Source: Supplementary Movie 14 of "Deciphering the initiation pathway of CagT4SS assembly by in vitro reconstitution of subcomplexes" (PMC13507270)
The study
The authors purify recombinant CagX, CagY and CagM, proteins of the Helicobacter pylori Cag type IV secretion system (genes from strain G27, expressed in E. coli), mix them in vitro and study how they come together. There are no cells in the film.

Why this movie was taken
It is one of several experiments in which the proteins are added in different orders. CagM-CagX complexes were first assembled on APTES-treated mica; a CagY fragment (CagY PRC-OMCC) was then added to the solution, at 0.3 and then 0.6 µM according to the methods. The film is high-speed atomic force microscopy in liquid: a fine tip scans the surface continuously, 0.5 s per frame. There is no fluorescence; colour is height, dark brown low and white high, and the height bar at right may rescale (0 to 9.2 nm in the first frame, 0 to 8.4 nm in the last). Single panel; clock from 0.0 to 90.0 s; scale bar 50 nm. The opening label reads "CagM-CagX on APTES/mica".

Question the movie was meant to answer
What happens, if anything, to the CagM-CagX complexes on the surface when CagY is added?

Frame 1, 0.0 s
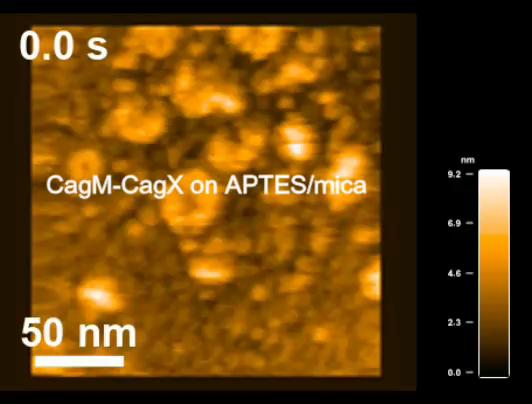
The Cag type IV secretion system lets *H. pylori* deliver the oncoprotein CagA into gastric epithelial cells. From other structural work, its outer-membrane core complex contains CagX, CagY, CagM, CagT and Cag3 (PMC7511236). CagX and CagY, relatives of VirB9 and VirB10, contribute to both the outer-membrane disc and the periplasmic ring beneath it, while CagM belongs to the disc. Here only CagM and CagX are present, held on aminosilane-coated mica, probably largely by charge. Adding the CagY PRC-OMCC fragment will test whether preformed CagM-CagX assemblies recruit it, rearrange, come apart or ignore it, and so whether order of assembly matters.

Before CagY is added, CagM and CagX have already formed oligomers, but not a uniform population. One complex near the centre is a nearly closed ring about 35 nm across with a lower middle. Neighbours of similar width are curved or gapped, perhaps partial rings, and a smaller ring spans about 20 nm. Several compact particles rise near the top of the height scale, possibly stacked, tilted or aggregated complexes. Low granules between them, dominating the emptier region below the rings, could be unassembled subunits, small oligomers or substrate roughness. Tip broadening makes these widths upper estimates, and height alone cannot distinguish CagM from CagX.

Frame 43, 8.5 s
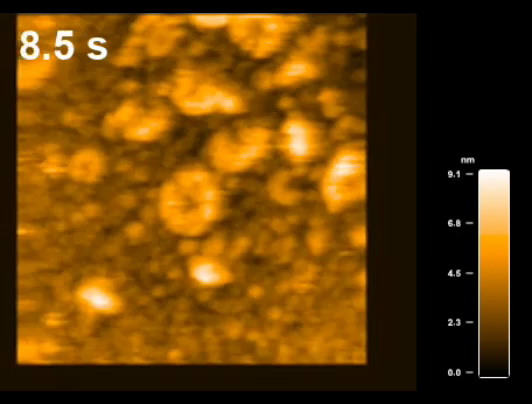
The CagM-CagX assemblies hold together through this interval, and nothing marks CagY addition yet, so I read it as a baseline. The large central ring keeps its closed, lumpy rim and small central depression. Clear of the label, it measures about 35 nm across at half height. The native core complex is about 40 nm wide (PMC7511236), but that particle also contains CagY, CagT and Cag3, so similar size does not mean the same composition.

The smaller ring, the gapped complexes and a C-shaped one about 20 nm wide beside the central ring also persist. The C stays open, so it gains no visible subunits over several seconds. Low granules between the complexes change from frame to frame, probably weakly held subunits or small oligomers jostled by diffusion or the tip. The stable rings thus give a reference for CagY's effect; features lost or gained at the edges reflect the shifting view, not binding or dissociation.

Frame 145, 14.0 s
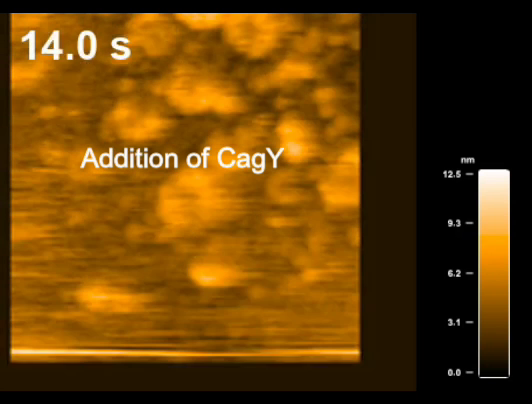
CagY PRC-OMCC has just entered the solution, at 13.5 s, and the CagM-CagX assemblies show no response yet that I can separate from the disturbance of adding it. The baseline before it was not static. The gapped complex's arm farther from the central ring falls from about 2.5 nm above the surface at 9.5 s to about 1 nm by 12.0 s, and the ring-like complex to the right of the C-shaped one drops its tall upper side, roughly 2 nm, at about 12.5 s. Flexible or loosely stacked parts therefore shift or detach without CagY, probably under the tip.

At 13.5 s, as the injection upset the tip's tracking, the central ring still had its rim and depression, and the C-shaped complex stayed open. By 14.0 s these and the remaining tall particles are in place, so the injection did not sweep them off the mica. The central depression is no longer resolved, but streaking blurs the whole field, so I would not read this as CagY filling the ring.

A binding response would probably need longer. At 0.3 µM, presumably the first dose, typical protein association rates give waits of seconds to tens of seconds per site, plus mixing time.

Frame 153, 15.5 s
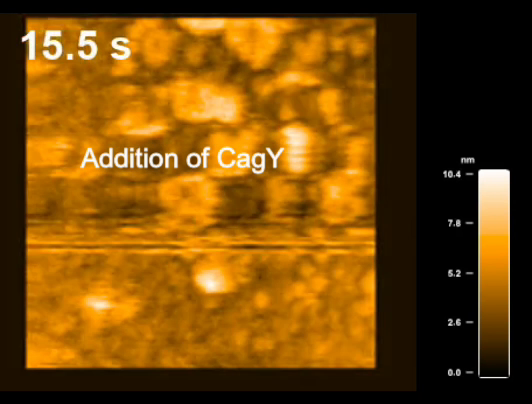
The CagM-CagX assemblies come through the first moments of CagY exposure without a detectable change in architecture. Once tracking recovers at 14.5 to 15.0 s, the central ring again shows its lumpy rim and low middle, and the neighbouring C-shaped complex is still open. The loss of the depression at 14.0 s was therefore blur, as suspected, with no sign of CagY stably filling the ring.

At 15.5 s a second disturbance crosses the surface partway through the scan. It distorts the lower rim of the central ring and the C-shaped complex, so their apparent changes cannot be read as disassembly or CagY binding. The two tall particles below the ring stay in place, so these complexes remain anchored.

CagY may still be mixing in or binding only a few sites. A few bound molecules, or CagY lying flat among the low granules, could escape notice here, so this early lack of change does not rule out recruitment.

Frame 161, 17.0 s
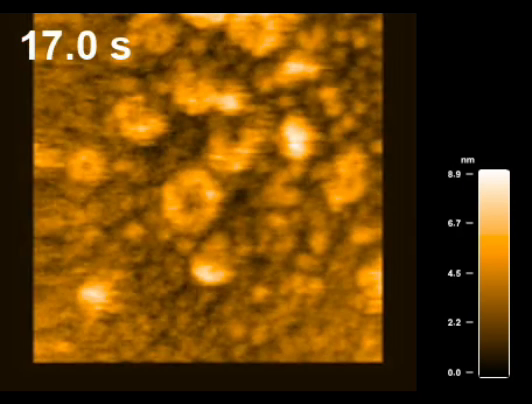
The CagM-CagX assemblies keep their basic architecture during the first 3 to 4 s of CagY exposure. Once scanning recovers at 16.0 s, the central assembly is again a complete ring with a low middle, so the damage to its lower rim at 15.5 s was a tip disturbance, not subunit loss. At 17.0 s the small ring to its left still has its central dip, and the gapped complex above and to the right of the central ring remains open. CagY has neither visibly plugged nor closed these assemblies.

The smaller C-shaped complex beside the central ring is less clear, now a low, irregular patch. It may have loosened or shed subunits, or the tip may be resolving it poorly.

Brighter spots on the central rim could be a few bound CagY molecules, but they appear in a single scan as the height range shrinks, so I would not count them as recruitment. CagY probably has not yet had time to occupy many sites, or its binding adds too little height to detect.

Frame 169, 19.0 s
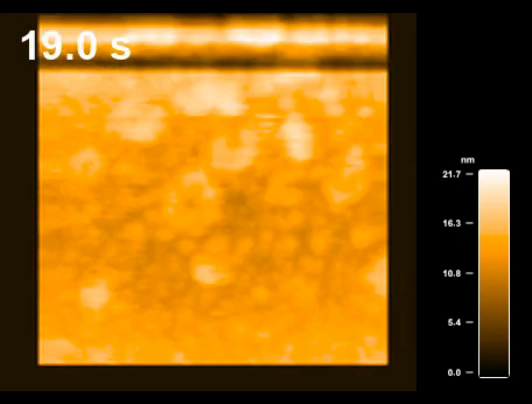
The CagM-CagX assemblies still keep their architecture about 5 s after CagY arrives, with no lasting gain or loss of material that I can resolve. Through 18.5 s the central ring stays closed around its low middle, and the gapped complex above it stays open. The bright spots on the central rim at 17.0 s fade by 17.5 to 18.0 s, and others appear elsewhere on the rim at 18.5 s. That favours scan noise, or at most very brief contacts, over CagY settling into stable sites.

The small C-shaped complex shows its open outline again at 18.0 to 18.5 s, so its blurring at 17.0 s was probably poor resolution, not subunit loss as I had allowed.

At 19.0 s another tip disturbance stretches the height range to 21.7 nm, so the apparent rise of the whole surface is not a CagY layer. The gapped complex, small ring and tall particles remain recognisable, so they are still anchored; the central rim is too faint to judge.

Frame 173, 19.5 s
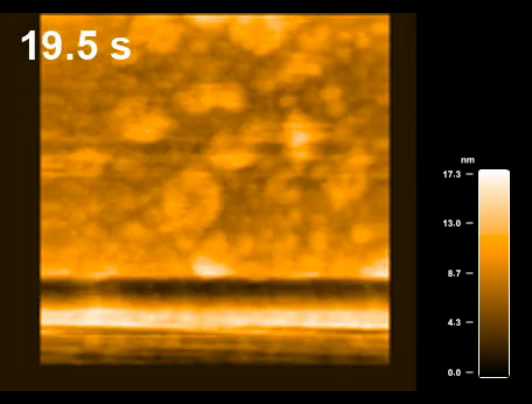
The CagM-CagX assemblies remain intact about 5.5 s after CagY arrives, and the interval shows no resolvable recruitment or disassembly. The central complex, too faint to judge at 19.0 s, is again a closed ring around a shallow low middle, so its subunits stayed together through the disturbance. The smaller C-shaped complex beside it again shows a curved outline around a low centre, with no sign of CagY closing or filling it.

The gapped complex above the ring and the small ring to its left are smeared along the scan direction, so the loss of their openings cannot be read as CagY binding. The tall particle just below the central ring is still anchored; another tip disturbance hides everything beneath it, including the second tall particle.

Rings that look the same before and after these jolts probably have cohesive subunit contacts and firm attachment to the mica. Sparse or low-lying CagY could still go undetected.

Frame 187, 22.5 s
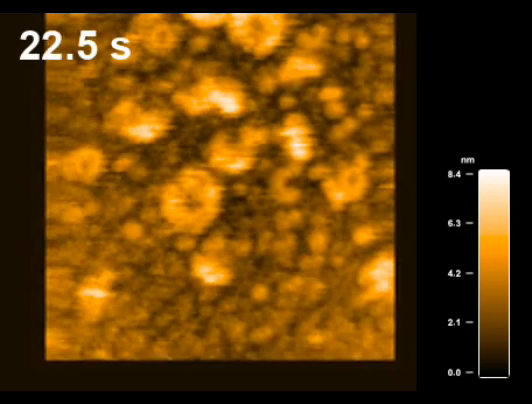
The CagM-CagX rings keep their individual architectures about 8.5 s after CagY arrives, so CagY has not remodelled them in any way I can resolve. With tracking steady from 21.0 s, the central ring is closed around its low middle, the gapped complex above it is open again and the small C-shaped complex has not closed. A faint raised spot inside the central ring at 22.5 s is too slight and brief to count as CagY docking.

The compact particles are less durable. The particle just below the ring keeps its height, but the one farther to the lower left, hidden at 19.5 s, shrinks from about 3.4 nm mean height at 20.0 s to about 2.2 nm at 22.5 s and loses its crisp outline. It is probably shedding loosely stacked protein under the tip; CagY could help, but nothing here shows it.

Small material between the complexes is also mobile. In the sparse area below the C-shaped complex, a patch is raised at 20.0 s, curved at 21.0 s and low and diffuse by 22.5 s, while a compact particle beside it stays put. The patch is probably a loosely attached oligomer rearranging or being pushed by the tip, and nothing shows it joining a ring.

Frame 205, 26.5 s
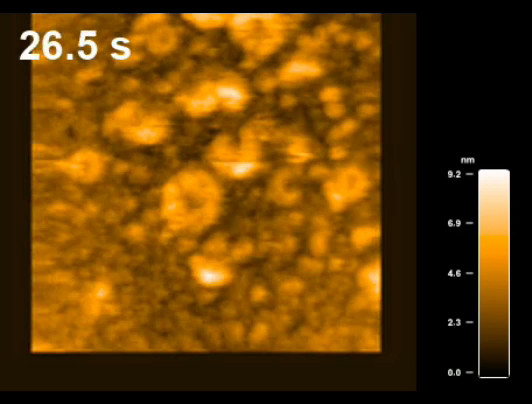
The ring-like CagM-CagX assemblies still hold their architecture about 12.5 s after CagY arrives, but less ordered complexes lose material. The tall, elongated particle to the right of the gapped complex stands high through 24.0 s, narrows at 24.5 s, breaks into streaks at 25.0 s and is a small, low remnant by 25.5 to 26.5 s, its mean height falling from about 3 to 1 nm. The modest change in height range cannot explain that drop. The particle to the lower left also stays reduced, now a diffuse mound about 2 nm high. Both were probably loosely packed or weakly attached, and the tip may have dragged subunits away. CagY could have loosened them, but a neighbouring complex lost its tall side before CagY arrived, so the tip alone can do this.

The central ring remains closed around its low middle, and the gapped and C-shaped complexes stay open, so CagY still completes none of them visibly. The loose patch below the C-shaped complex gathers, streaks and shrinks again while its compact neighbour stays put, supporting a weakly held oligomer rather than steady growth by CagY recruitment.

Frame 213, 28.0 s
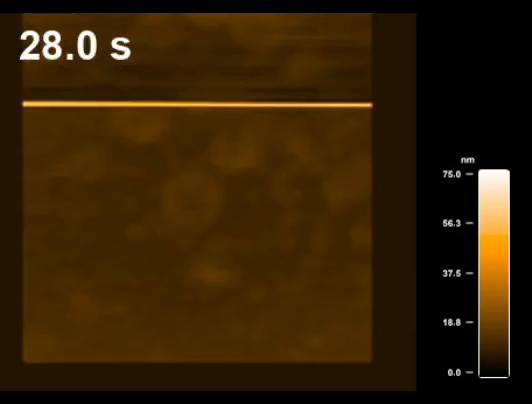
The CagM-CagX rings keep their architecture about 14 s after CagY arrives, still without resolvable recruitment. Through 27.5 s the central ring is closed around its low middle, and the gapped and C-shaped complexes stay open. The ring's rim looks brighter at 27.5 s, but so do many neighbours as the height range shrinks to 8.1 nm, so I would not count this as CagY loading.

The loose particle to the right of the gapped complex broadens at 27.0 to 27.5 s, with streaks across it, but its mean height stays near 1.2 nm, so the lost material has not come back; what remains probably wobbles under the tip. The lower-left particle drops again, from about 2.3 nm at 27.0 s to 1.3 nm at 27.5 s, leaving little more than a faint patch.

At 28.0 s a sudden jump along one scan line stretches the height range to 75 nm, far too tall and straight to be protein. It might reflect the second CagY addition, but nothing labels it as such. The central ring and the tall particle below it remain faintly recognisable, so they are still anchored; finer changes cannot be judged.

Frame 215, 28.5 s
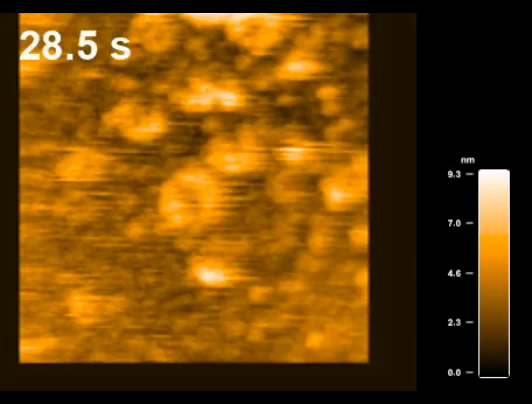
The CagM-CagX rings come through the jolt at 28.0 s intact, about 15 s after CagY arrives, with no resolvable recruitment. With the height range back to 9.3 nm, the central complex is again a closed ring around a low middle, and the tall particle below it is still in place. The 75 nm line left no deposit on the surface, which supports a tip jump rather than protein landing. The lower-left particle, already fading at 27.5 s, is now only a low patch about 1 nm high, so most of it has gone.

Fine streaks trail from the central ring's right flank and from the loose particle beyond the gapped complex, whose streaked top reaches higher in this scan although its mean height is unchanged. Loosely held subunits, or CagY making brief contacts, could flicker this way. Similar streaks cross empty surface, though, so incomplete recovery of tip tracking explains them more simply.

The gapped complex looks fuller and the small C-shaped one is only a faint curved outline. In one streaked scan, I would not read either as CagY filling a gap or as subunit loss.

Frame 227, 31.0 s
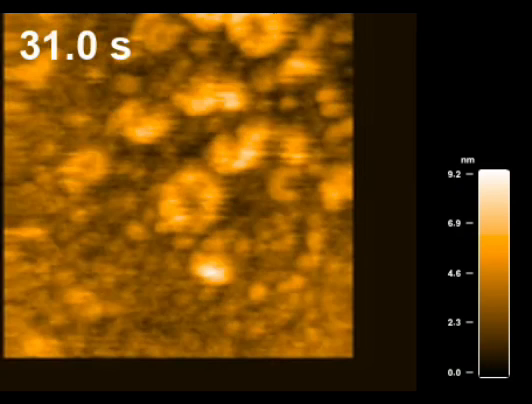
The gapped CagM-CagX complex above the central ring regains a raised arm about 16 to 17 s after CagY arrives. The arm, on the side away from the central ring, is low and narrow at 29.5 s (about 1 nm), rises at 30.0 s and stands as a tall diagonal band at 30.5 and 31.0 s, about 3 nm high. The height range widens meanwhile, from 8.5 to 9.2 nm, so rescaling cannot explain the rise. It could be read as CagY loading, but the same arm stood about 2.5 nm high before CagY and dropped at 10 to 12 s. A flexible arm returning to an upright position, or loose CagM-CagX subunits moving back, therefore fits better. The notch beside the arm stays open.

The other assemblies do not follow. The central ring stays closed around its low middle, and the small C-shaped complex is crisp and open again, so its faintness at 28.5 s was poor tracking. The loose particle beyond the gapped complex still changes outline between scans. The raised lower area at 30.5 s is gone by 31.0 s, so it was a tip disturbance, not a protein layer.

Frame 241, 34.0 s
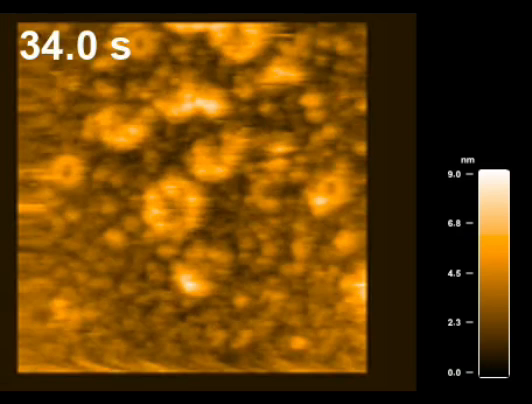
The gapped CagM-CagX complex lowers the raised arm again, which argues against stable CagY recruitment there. The arm stays tall through 32.5 s, apart from a disturbed scan at 31.5 s, narrows at 33.0 to 33.5 s, and is low again by 34.0 s, about 20 s after CagY arrives. The height range is nearly the same as at 31.0 s, so rescaling does not explain the drop. The arm made the same kind of drop before CagY was added, so a flexible arm or briefly held subunits need no CagY, though a short contact remains possible.

The central ring stays closed around its low middle and the C-shaped complex stays open. The loose particle beyond the gapped complex splits into low patches at 34.0 s, another sign of weak cohesion.

A low arc now shows beside the tall particle below the central ring, which may therefore be the high side of a tilted or uneven ring. Sharper dips and granules appear across the field together at 34.0 s, suggesting better tip resolution rather than a wave of CagY binding.

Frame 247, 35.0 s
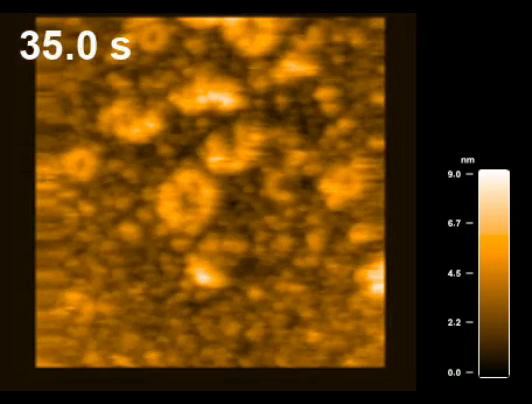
The ring-like CagM-CagX assemblies are still unchanged about 21 s after CagY arrives, and the interval shows no lasting recruitment. The central ring stays closed around its low middle, and the C-shaped complex is sharply open at 34.5 and 35.0 s, so CagY fills neither.

Flexible or loosely held parts still fluctuate. The gapped complex's far arm is streaked at 34.5 s and a distinct, moderately raised band at 35.0 s, about 2 nm high, with its notch open. It has therefore not been lost, which favours a mobile arm over subunits leaving for good. The loose particle beyond it is a streaked lump at 34.5 s and falls almost to the level of the bare surface at 35.0 s. This is a second step of loss after the one at 25 s, and its last remnant has probably been swept away by the tip or come off the mica.

The ring-like complex to the right of the C-shaped one loses its bright spot and its dip blurs, probably through scan noise. The arc beside the tall particle is now mostly separate low patches, so my tilted-ring suggestion is less secure.

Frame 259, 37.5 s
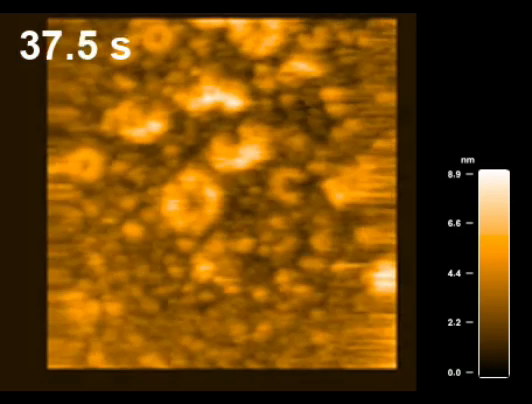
The tall particle below the central ring abruptly loses its upper part about 22 s after CagY arrives, while the ring-like CagM-CagX assemblies hold together. It stands near the top of the height scale at 35.5 s, but by 36.0 s only a low, streaked patch remains, and it stays low through 37.5 s. Neighbouring tall particles keep their height, so rescaling cannot explain a drop of roughly 2 to 3 nm. Loss within one scan suggests that a loosely stacked piece detached or tipped over, probably under the tip. CagY might have weakened it, but one event cannot show that. I was wrong to treat this particle as firmly anchored throughout.

The central ring stays closed around its low middle and the C-shaped complex stays open. The gapped complex is higher along its base at 36.5 to 37.5 s with its notch still open, and small bright spots appear on the central rim. Both resemble earlier fluctuations, so neither yet shows CagY recruitment.

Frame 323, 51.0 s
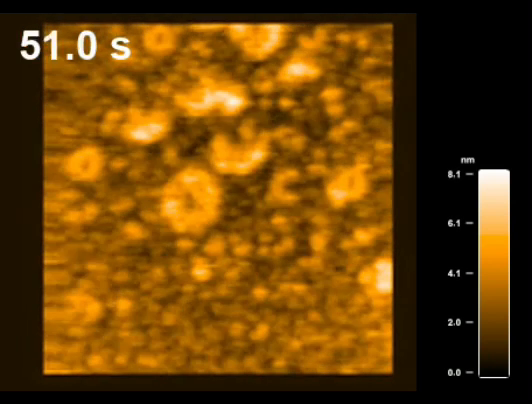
The CagM-CagX rings remain intact about 37 s after CagY arrives, with no lasting recruitment I can resolve. The central ring stays closed around its low middle, and the C-shaped complex is still open. The gapped complex is a clear crescent by 51.0 s; its base brightens and fades, so the height gain at 37.5 s did not mark stable CagY loading.

The complex to the right of the C-shaped one, smeared by poor tracking at 40.0 to 44.5 s, reappears as a ring with a dip and raised edge, supporting scan noise as the cause of its earlier blurring. The particle that lost its upper part stays low, so nothing has rebuilt it. The complex above and left of the central ring becomes lower on its outer side at 38.0 s, from about 2 to 1.2 nm, and stays so, probably through subunit loss.

The wait now exceeds many plausible binding times at 0.3 µM. Preassembly or mica attachment may hide CagY's sites, though slow, sparse or low-profile binding remains possible.

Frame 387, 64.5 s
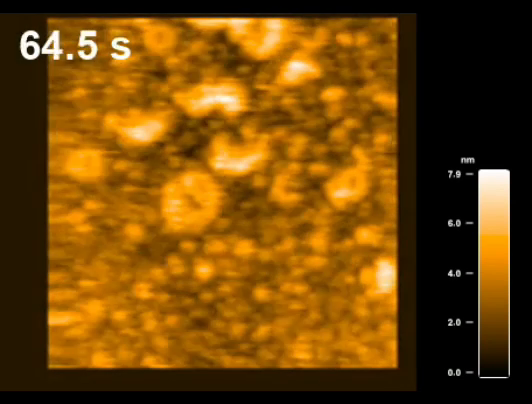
The CagM-CagX assemblies remain essentially unchanged about 50 s after CagY arrives, with no lasting recruitment or disassembly that I can resolve. The central ring stays closed around its low middle. Parts of its rim stand high at 53.0 s but not at 64.5 s, although both scans have a 7.9 nm range, so this is a reversible fluctuation, probably from flexible domains or tip contact, rather than accumulating CagY. The gapped complex likewise brightens along its base yet stays a crescent, and the C-shaped complex stays open. Their exposed ends have not nucleated visible growth, though closing them may need free CagM-CagX as well as CagY.

The small ring to the left loses its dip in streaks at 57.5 to 60.0 s, regains it at 62.0 s and blurs again by 64.5 s, so this is not stable filling. The loose patch at the same edge rises at 62.0 s and falls back by 64.5 s, probably weakly held material moved by the tip.

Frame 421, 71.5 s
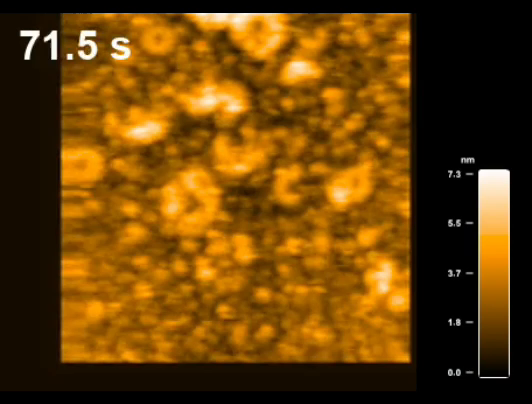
The CagM-CagX assemblies still show no lasting recruitment or disassembly about 57 s after CagY arrives, although the small C-shaped complex briefly looks nearly closed. Low material seems to bridge its mouth at 69.0 to 70.0 s. By 71.5 s the gap is visible again, though its floor is still about half a nanometre higher than it was before 60 s. A mobile end or a loose subunit moving through could do this; a transient CagY contact is possible, but the ring is not completed.

The central ring remains closed around a clearer low middle. High spots shift around its rim, as before, so they do not build up as stable CagY loading should. The gapped complex keeps its notch, and its base is lower at 71.5 s even though the height range has shrunk to 7.3 nm, again arguing against accumulated protein.

The small ring to the left blurs at 68.0 to 70.0 s and regains its dip by 71.5 s. Other dips sharpen with it, which suggests better tip resolution rather than remodelling. The extra lump beside the tall particle at the far edge comes into view as the scan area shifts, so it is not new binding.

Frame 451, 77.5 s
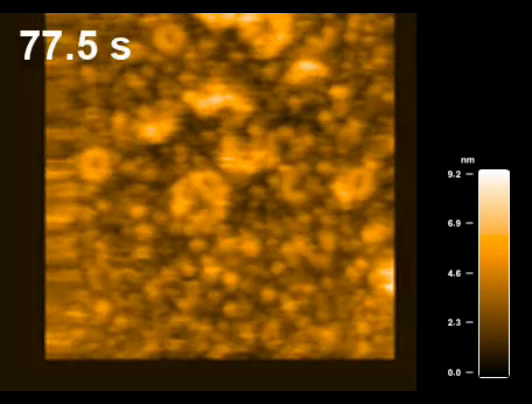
The CagM-CagX assemblies still show no lasting recruitment, remodelling or disassembly about 63 s after CagY arrives. The central ring stays closed around its low middle, and its shape is as regular at 77.5 s as at any time in the movie. A high spot on its left rim, present through 76.5 s, is less prominent at 77.5 s as the height range widens to 9.2 nm, so it gives no evidence of growing CagY load. Low, diffuse material lies across the mouth of the C-shaped complex through most of 73 to 77.5 s, but the two ends do not join. It could be loose subunits, a moving granule or CagY; height cannot say which. Streaks cross the gapped complex from 76.5 s and soften its notch, which is not enough to claim filling.

The scan area shifts between 76.5 and 77.5 s, bringing the small ring away from the distorted scan edge. It now appears compact, round and closed around a clear dip, so its earlier losses of the dip were probably edge distortion. The loose patch I described at that edge may likewise have been partly a scanning effect rather than mobile protein.

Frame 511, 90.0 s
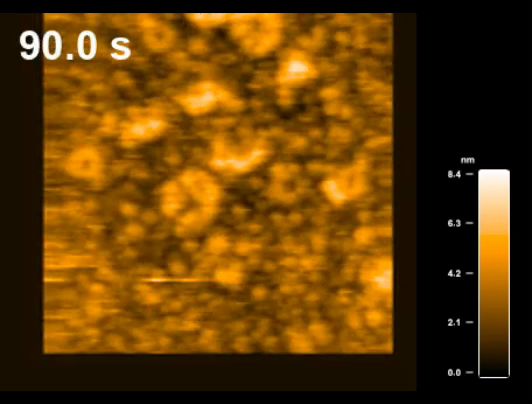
The CagM-CagX rings end the movie, about 76 s after CagY arrives, with the architecture they had before it. The central ring stays closed around its low middle, about 35 nm wide as at the start, and its rim stands no higher above its surroundings. High spots move around its rim between 82.0 and 86.0 s and fade by 88.0 s, as expected of flexible domains or tip contact rather than accumulating CagY. The small ring keeps its 20 nm width and its dip. The arched complex above the gapped one raises one end from 82.0 to 86.0 s, then loses that height. The looser assemblies are not as they were: the tall particles that lost height earlier have not been rebuilt.

The gapped complex sharpens into a crescent with its notch open, so the softening at 77.5 s was not filling. Low material leaves the mouth of the C-shaped complex at 82.0 to 83.5 s and is back at 88.0 and 90.0 s, when the C looks nearly closed. This coming and going fits a mobile end or passing subunit better than stable closure.

Preassembled CagM-CagX rings thus show no visible response to CagY here. Buried binding sites, surface attachment or a required assembly order could explain this; sparse or low-profile binding remains possible.

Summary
CagM and CagX, two components of the *H. pylori* Cag secretion core complex, had already formed closed rings, open arcs and compact particles on the mica before CagY arrived (0 to 13 s). This baseline already moved: the gapped complex's far arm dropped at 10 to 12 s, and the complex right of the C-shaped one lost its tall side at about 12.5 s. CagY PRC-OMCC entered at 13.5 s. The central ring, 35 nm across, kept its width, closed rim and low middle through tip disturbances (19.0, 28.0 s) to 90 s, as did a 20 nm ring. The gapped complex's far arm rose again at 30 s, to roughly its pre-CagY height, dipped at 34 s, recovered and sank slowly from about 50 s.

Looser assemblies lost height lastingly: the particle beside the gapped complex in two steps (25 and 35 s), the lower-left one gradually (20 to 28.5 s) and the one below the central ring at 36 s. The complex above and left of the ring lost its outer side at 38 s. Weak cohesion and tip force probably explain these losses, as for the one before CagY.

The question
CagY produces no visible, lasting recruitment to preformed CagM-CagX rings, nor does it take them apart, over about 76 s. The central ring's rim stands about 2.5 nm above its immediate surroundings before CagY and 2.3 nm at the end, so it has not loaded protein. Brief rises in rims and arms reversed, and the arm moved as much before CagY. A companion film (Supplementary Movie 15) shows rings of much the same size, 34 and 37 nm, with and without CagY.

The movie answers this partly. It cannot exclude sparse, low-profile, brief or slow binding. It has no label for CagY, no control injection and no marked second dose. The losses of particles cannot be attributed to CagY. CagM covering the CagY site on CagX is a plausible reason for the silence, but order dependence needs the other addition experiments.

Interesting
Rings outlast compact particles. Three tall particles lose most of their height while closed rings survive the same scanning, and a further complex lost its tall side before CagY. Ring closure may give each subunit two neighbours and spread force, whereas the particles may be loose stacks. The difference is clear; its cause is uncertain. Buffer-only injections at several tip forces would separate CagY from tip damage.

The small rings may lack CagM. They measure about 20 nm, close to the 19 nm CagX-only ring in Supplementary Movie 10 and far from the 35 nm CagM-CagX rings. If so, they should be the rings most open to CagY. The CagX-CagY ring in that film is about 22 nm, yet the small ring here keeps its width and dip to 90 s. Either it contains CagM after all, CagY binding is slow here, or the 3 nm difference is too small to see. CagM tagging or class averages would test this.

The background becomes more granular. Low particles in the sparse area rise from about 17 to 25 per scan, mostly after 34 s, and low material comes and goes in the mouth of the C-shaped complex from about 62 s. Fine contrast on the central ring's rim does not increase, so sharper imaging may not be the whole cause. The granules could be adsorbed CagY or debris from the eroding particles. CagY on bare APTES-mica, or tagged CagY with simultaneous fluorescence, would tell.

